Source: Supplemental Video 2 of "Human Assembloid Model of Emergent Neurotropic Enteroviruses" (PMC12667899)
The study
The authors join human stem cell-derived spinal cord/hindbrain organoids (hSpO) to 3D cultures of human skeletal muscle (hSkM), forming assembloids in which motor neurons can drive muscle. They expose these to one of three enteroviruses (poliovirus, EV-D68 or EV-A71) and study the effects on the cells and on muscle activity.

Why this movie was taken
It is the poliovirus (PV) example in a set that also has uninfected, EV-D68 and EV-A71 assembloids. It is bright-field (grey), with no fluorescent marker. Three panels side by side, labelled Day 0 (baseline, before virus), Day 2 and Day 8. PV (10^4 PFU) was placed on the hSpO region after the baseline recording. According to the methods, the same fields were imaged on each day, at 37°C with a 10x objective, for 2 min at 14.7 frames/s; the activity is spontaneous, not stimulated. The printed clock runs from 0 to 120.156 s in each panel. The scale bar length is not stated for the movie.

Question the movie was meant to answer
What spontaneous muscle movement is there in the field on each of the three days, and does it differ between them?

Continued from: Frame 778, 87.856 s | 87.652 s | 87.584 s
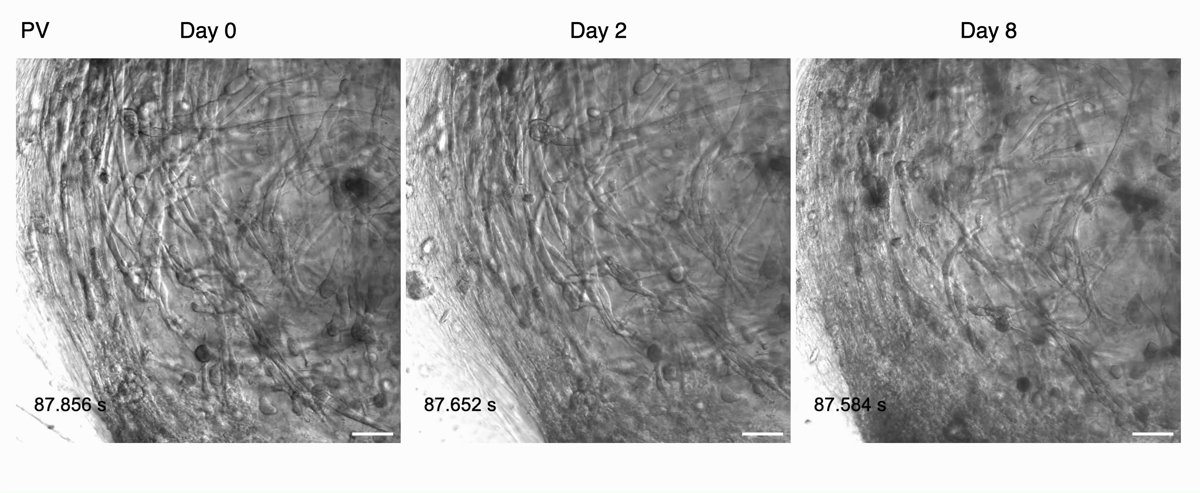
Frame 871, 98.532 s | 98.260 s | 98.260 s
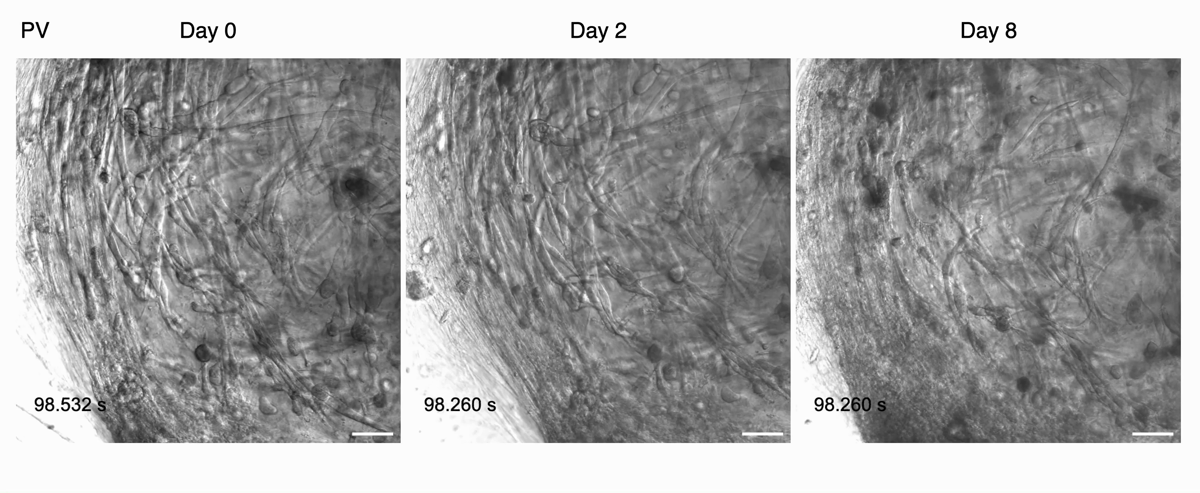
The Day 0 forked myotubes stop their rhythm at about 90.7 s, relax to the same position they held in their first pause, rest for about 7 s and abruptly restart near 97.6 s. Returning to one fixed rest length shows that the earlier beating was contraction superimposed on a partly shortened state. The Day 0 margin goes on twitching through the pause, so the interruption is confined to the fork's own driver, perhaps a motor neuron that falls silent or a myotube membrane that stops oscillating.

The Day 2 forked fibres contract near 88.2, 91.9 and 94.4 s, then in a cluster around 97 to 98 s that keeps them shortened for about a second. The margin twitches near 88.5, 90.3 and 95.5 s.

On Day 8 the deep strand tugs weakly near 89.5, 91.8 and 97.8 s. Uninfected muscle also pauses, but its pauses are local and last seconds, unlike the stillness over nearly the whole Day 8 field.

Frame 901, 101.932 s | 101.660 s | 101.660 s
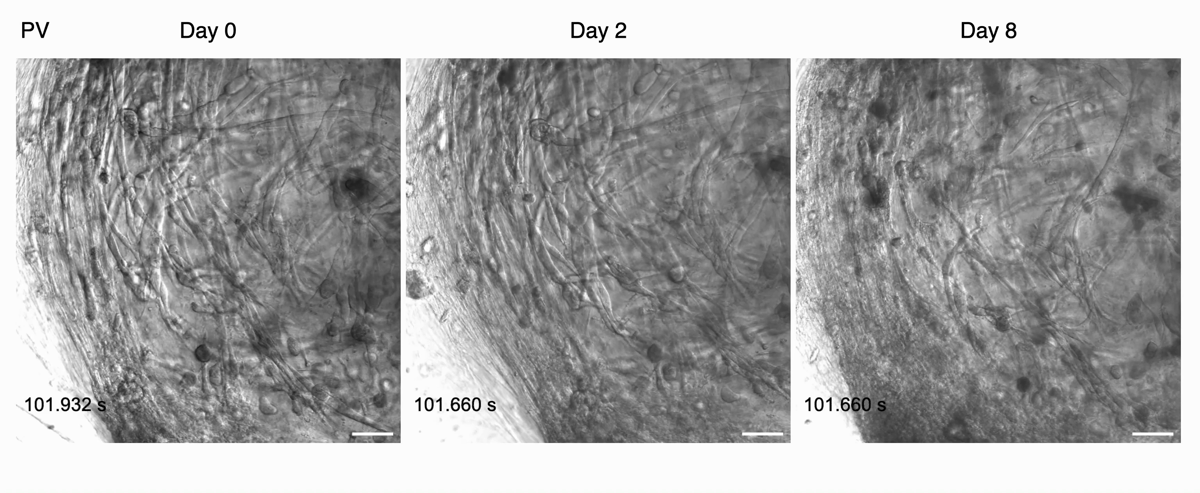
The Day 0 forked myotubes are beating again at about two per second, with excursions back to roughly the size seen when the rhythm first began. The 7 s rest evidently restored them, which fits recovery from fatigue or from calcium accumulating during the long run of beats. The Day 0 margin makes a strong cluster of contractions near 101 to 101.5 s, held for almost a second.

The Day 2 forked fibres contract near 100.3 and 100.8 s and again at the very end of this stretch, and the margin twitches near 100.5 and 101.7 s, so both groups are active and here partly coincide.

The Day 8 muscle shows only a faint tug of the deep strand near 101.0 s. In a span this short, several fibre groups contract before virus and two days after it, while nearly all of the Day 8 tissue stays still.

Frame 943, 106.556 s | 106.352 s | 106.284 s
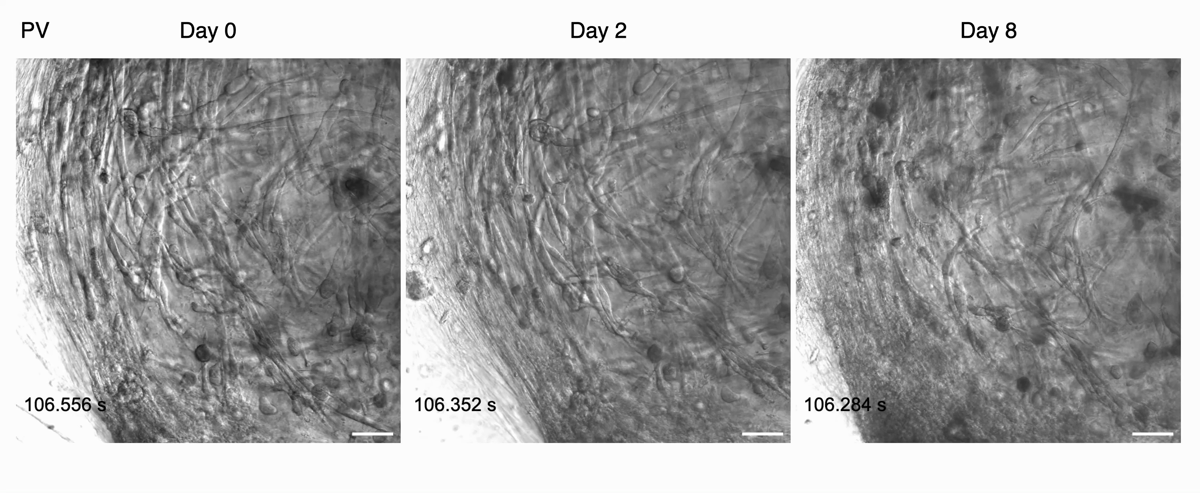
The Day 0 margin twitches strongly near 102.4, 103.7, 104.8 and 105.2 s, and its forked fibres keep beating at about two per second. The marginal pulls are among the largest of the recording, so the uninfected muscle is not running down over two minutes of spontaneous activity.

The Day 2 forked fibres contract near 102.8, 103.4 and 105.2 s, each time relaxing fully, and the margin twitches near 103.4 and 105.0 s. Fork and margin fall close together here, though over the recording so far they have mostly kept separate times, so a shared input to both is possible but not needed.

The Day 8 muscle remains still apart from one weak tug of the deep strand near 104.1 s. Its quiet cannot be a simple pause in a muscle that was rarely active, because before virus this tissue seldom went more than a few seconds without contracting somewhere.

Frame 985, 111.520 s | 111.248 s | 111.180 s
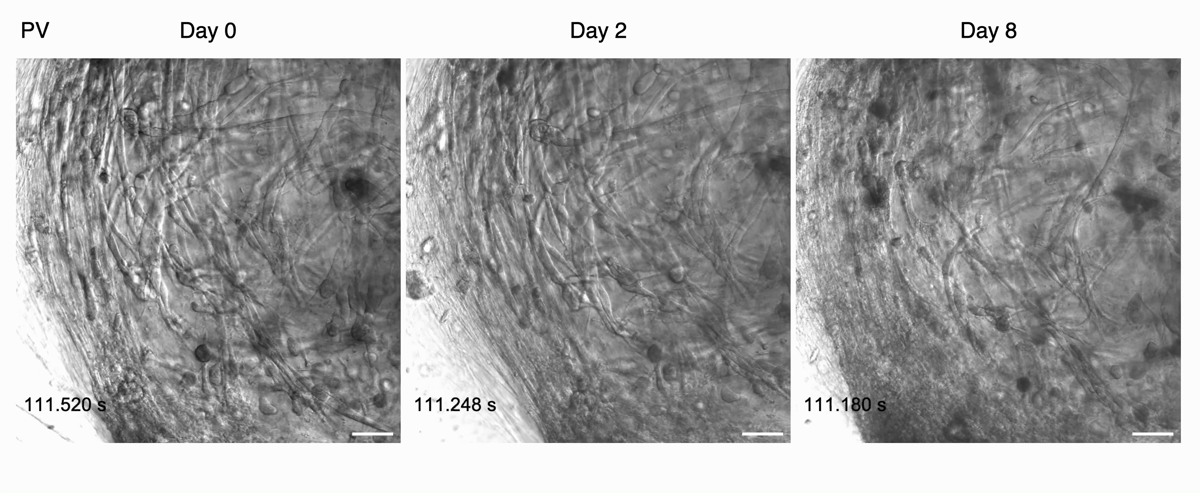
The Day 2 forked myotubes rest for about 4 s and then contract near 109.8 and 110.5 s. The lull resembles earlier ones and ends by itself, so it fits episodic drive rather than failing excitability. The Day 2 margin rests at about the same time and returns with a twitch near 109.1 s and a strong one near 111.0 s.

The Day 0 deep strand twitches near 107.5 s, its first since about 68 s, while the margin tugs near 107.0, 109.6, 110.3 and 111.0 s and the forked fibres keep beating. A strand so rarely active shows that a still fibre is not necessarily a dead or denervated one; it is stillness across the whole field that would be unusual.

That is what Day 8 shows. Only its deep strand moves, weakly, near 106.5 and 110.5 s.

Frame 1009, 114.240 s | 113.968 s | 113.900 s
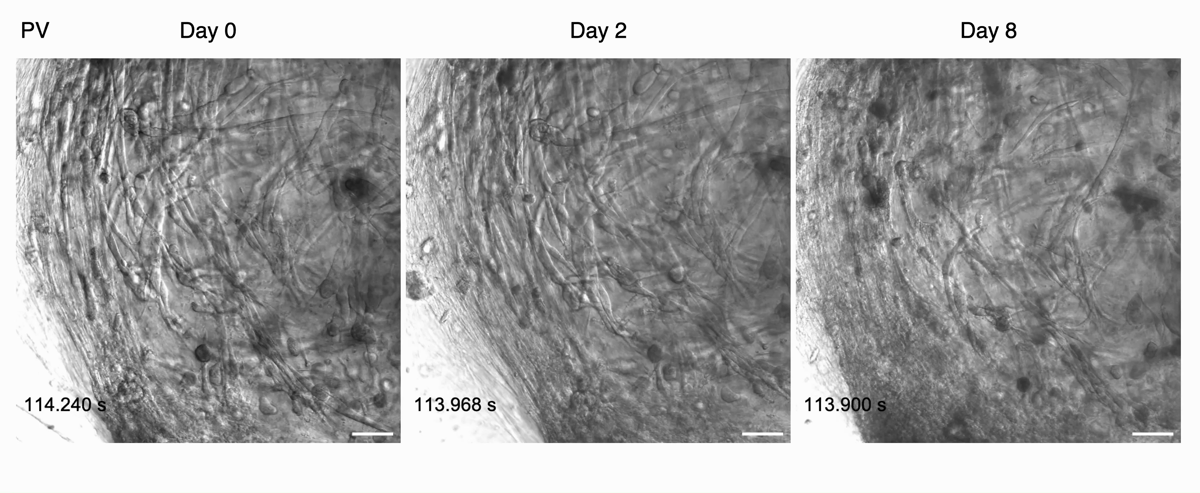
The Day 2 forked myotubes make a strong contraction that peaks near 112.2 s and lasts about 1.1 s, reshaping the bright gap at their junction before they relax by about 113 s. Its length suggests several activations fused together rather than one twitch. The Day 2 margin contracts separately, near 111.5, 112.8 and 113.3 s.

The Day 0 margin tugs near 112.4, 113.1 and 114.0 s, the last among its strongest; the deeper strand twitches near 113.6 s; and the forked fibres keep their fast beat. All three Day 0 groups are thus active within about 3 seconds.

The Day 8 muscle shows no contraction, even in the deep strand. Two days after poliovirus the muscle contracts at least as forcefully as before it, so whatever silences this tissue acts later, which would fit progressive loss of motor neurons, progressive muscle damage or both.

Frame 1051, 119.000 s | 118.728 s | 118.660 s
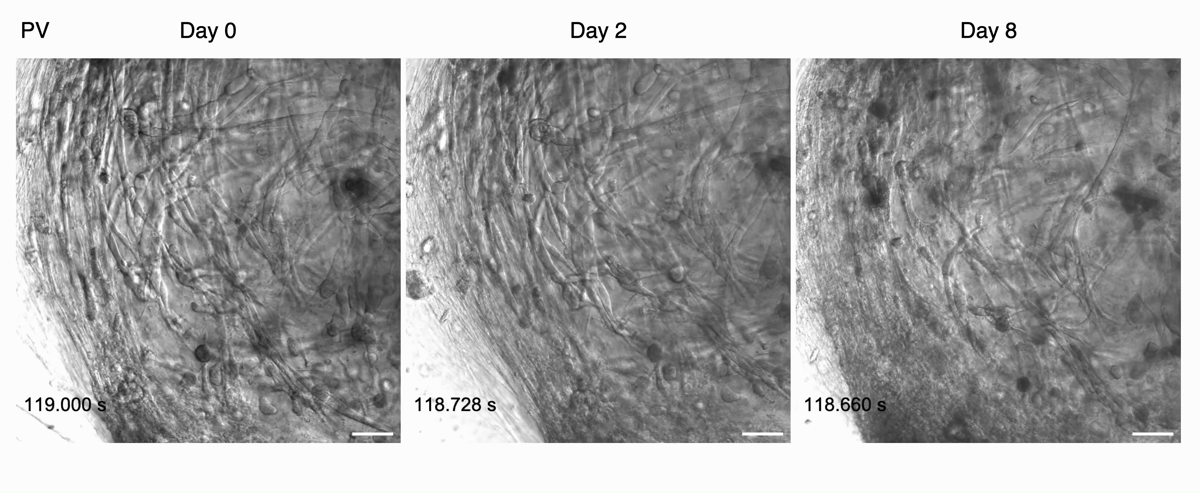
The Day 2 forked fibres and the margin contract at the same moments near 115.3 and 118.7 s. The fork's bright gap narrows as the fibres draw in, and the marginal bundle pulls along its length. Each fork twitch lasts under half a second and relaxes quickly. Most earlier contractions of the two groups were not shared, so this coincidence may be chance or an input that sometimes reaches both.

The Day 0 margin tugs about once a second near the end, at 117.0, 118.1 and 118.8 s, the deeper strand twitches near 116.7 s, and the forked fibres keep beating. The uninfected muscle stays spontaneously active to the end of the recording.

On Day 8 the deep strand tugs once, near 115.3 s, and the rest is still. The coarser, clumped Day 8 margin is also where the earlier days' strongest contractions were, so loss of contracting fibres there is one possible reason for the quiet, alongside loss of drive.

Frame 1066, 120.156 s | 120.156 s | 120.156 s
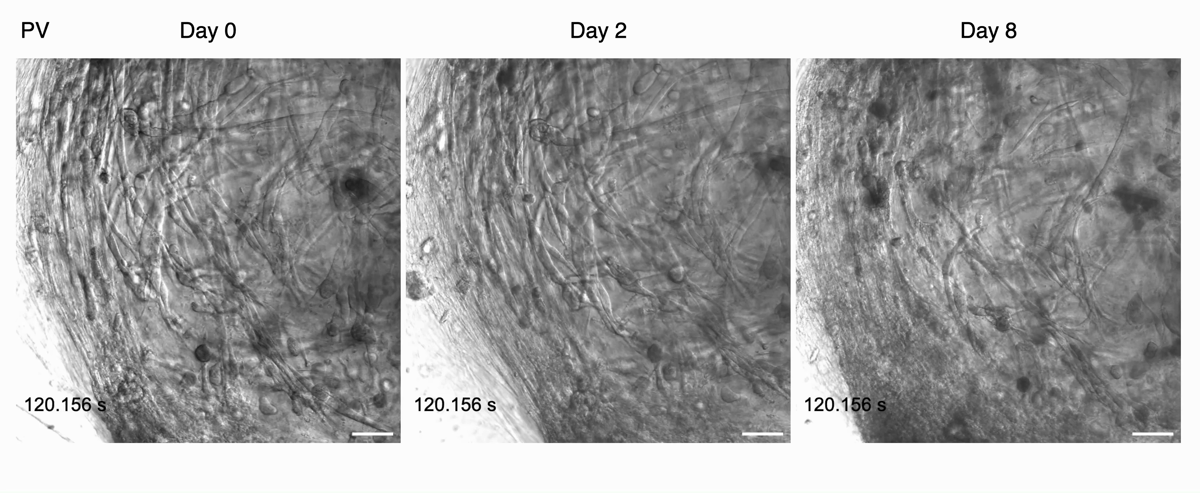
The Day 0 muscle ends its recording in mid-activity: the margin makes one of its strongest contractions near 119.3 s and the deeper strand twitches at about 119.5 s. The Day 2 margin and forked fibres make smaller movements in the last second. The Day 8 muscle shows none.

Across the two minutes, muscle before virus contracted spontaneously in several independent groups, with the margin twitching roughly 30 to 40 times a minute and the forked fibres beating about twice a second except in two pauses. Two days after poliovirus the margin was similarly active and the forked fibres contracted roughly 25 to 30 times a minute, less often but with larger pulls. By Day 8 only one deep strand still tugged, weakly, about 20 times a minute.

Movement has therefore been almost lost between Day 2 and Day 8, together with a coarser, less fibrous margin. Motor neuron death would explain this, but direct muscle infection or degeneration would too, and the movie cannot separate them.

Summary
In these assembloids, hSpO motor neurons can drive human myotubes: acetylcholine depolarises the fibre, calcium leaves its stores, and actin and myosin shorten it. Poliovirus readily infects human stem cell-derived motor neurons and causes cell death in tissue enriched for them (PMC7815649), so lost drive would be expected to reduce movement. Neurons, synapses and virus cannot be identified here.

Before virus, the Day 0 muscle contracted spontaneously throughout. The marginal fibres twitched irregularly, roughly 30 to 40 times a minute. The deeper forked myotubes were held partly shortened until about 10 s, rested until about 22.6 s, then beat about twice a second, with another rest from about 90.7 to 97.6 s. A deeper strand twitched only about nine times. On Day 2 the same kinds of group were active: the margin twitched about as often as on Day 0, and the forked fibres contracted about 25 to 30 times a minute, with larger pulls and full relaxation between them. On Day 8 the margin and forked fibres were still. Only one deep strand tugged, weakly, about 20 times a minute. The Day 8 margin was also more granular, with fewer distinct fibres.

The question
Spontaneous contraction was vigorous on Day 0, at least as widespread on Day 2, and almost absent on Day 8. Repeated tugs occurred in about three-quarters of the field on Day 0, nine-tenths on Day 2, and a single small patch on Day 8. The uninfected example keeps moving over about four-fifths of its field on all three days, so eight days in culture alone need not stop movement. The EV-D68 and EV-A71 examples also move on Days 0 and 2 and are nearly still on Day 8. The movie therefore shows a late loss of movement, between Day 2 and Day 8, but not its cause. Each condition is one example field, the very first seconds of Day 8 are poorly refreshed, and the fastest rhythms could be under-counted.

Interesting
First, movement disappears late: Day 2 is no weaker than Day 0. Motor neurons may die or disconnect only after Day 2, or virus may reach and damage muscle later. Direct muscle damage is plausible, since EV-D68 abolished contraction of nerve-free human muscle by day 7 (PMC12413549). I am confident of the timing and unsure of the cause. Electrical or acetylcholine stimulation on Day 8 would show whether the fibres can still contract, and staining for motor neurons, viral protein and myosin heavy chain would show what was lost.

Second, margin, fork and deep strand keep largely separate rhythms on Days 0 and 2. They may be driven by different motor neurons, or each may pace itself. In one human muscle and rat spinal cord co-culture, contractions near 1 per second stopped when acetylcholine receptors were blocked (PMC7599749), but nerve-free 3D human muscle can also twitch (PMC6516829). Separate timing is clear; its source is a guess. Blocking acetylcholine receptors on Day 0, with calcium imaging, would test it.

Third, one deep strand still contracts on Day 8. It may keep a surviving motor axon or be a self-exciting myotube spared by virus. The tugs are tiny but recur in the same fibres, so I am fairly sure they are real. The same receptor block, and mapping CD155 and viral RNA around the strand, would separate these.

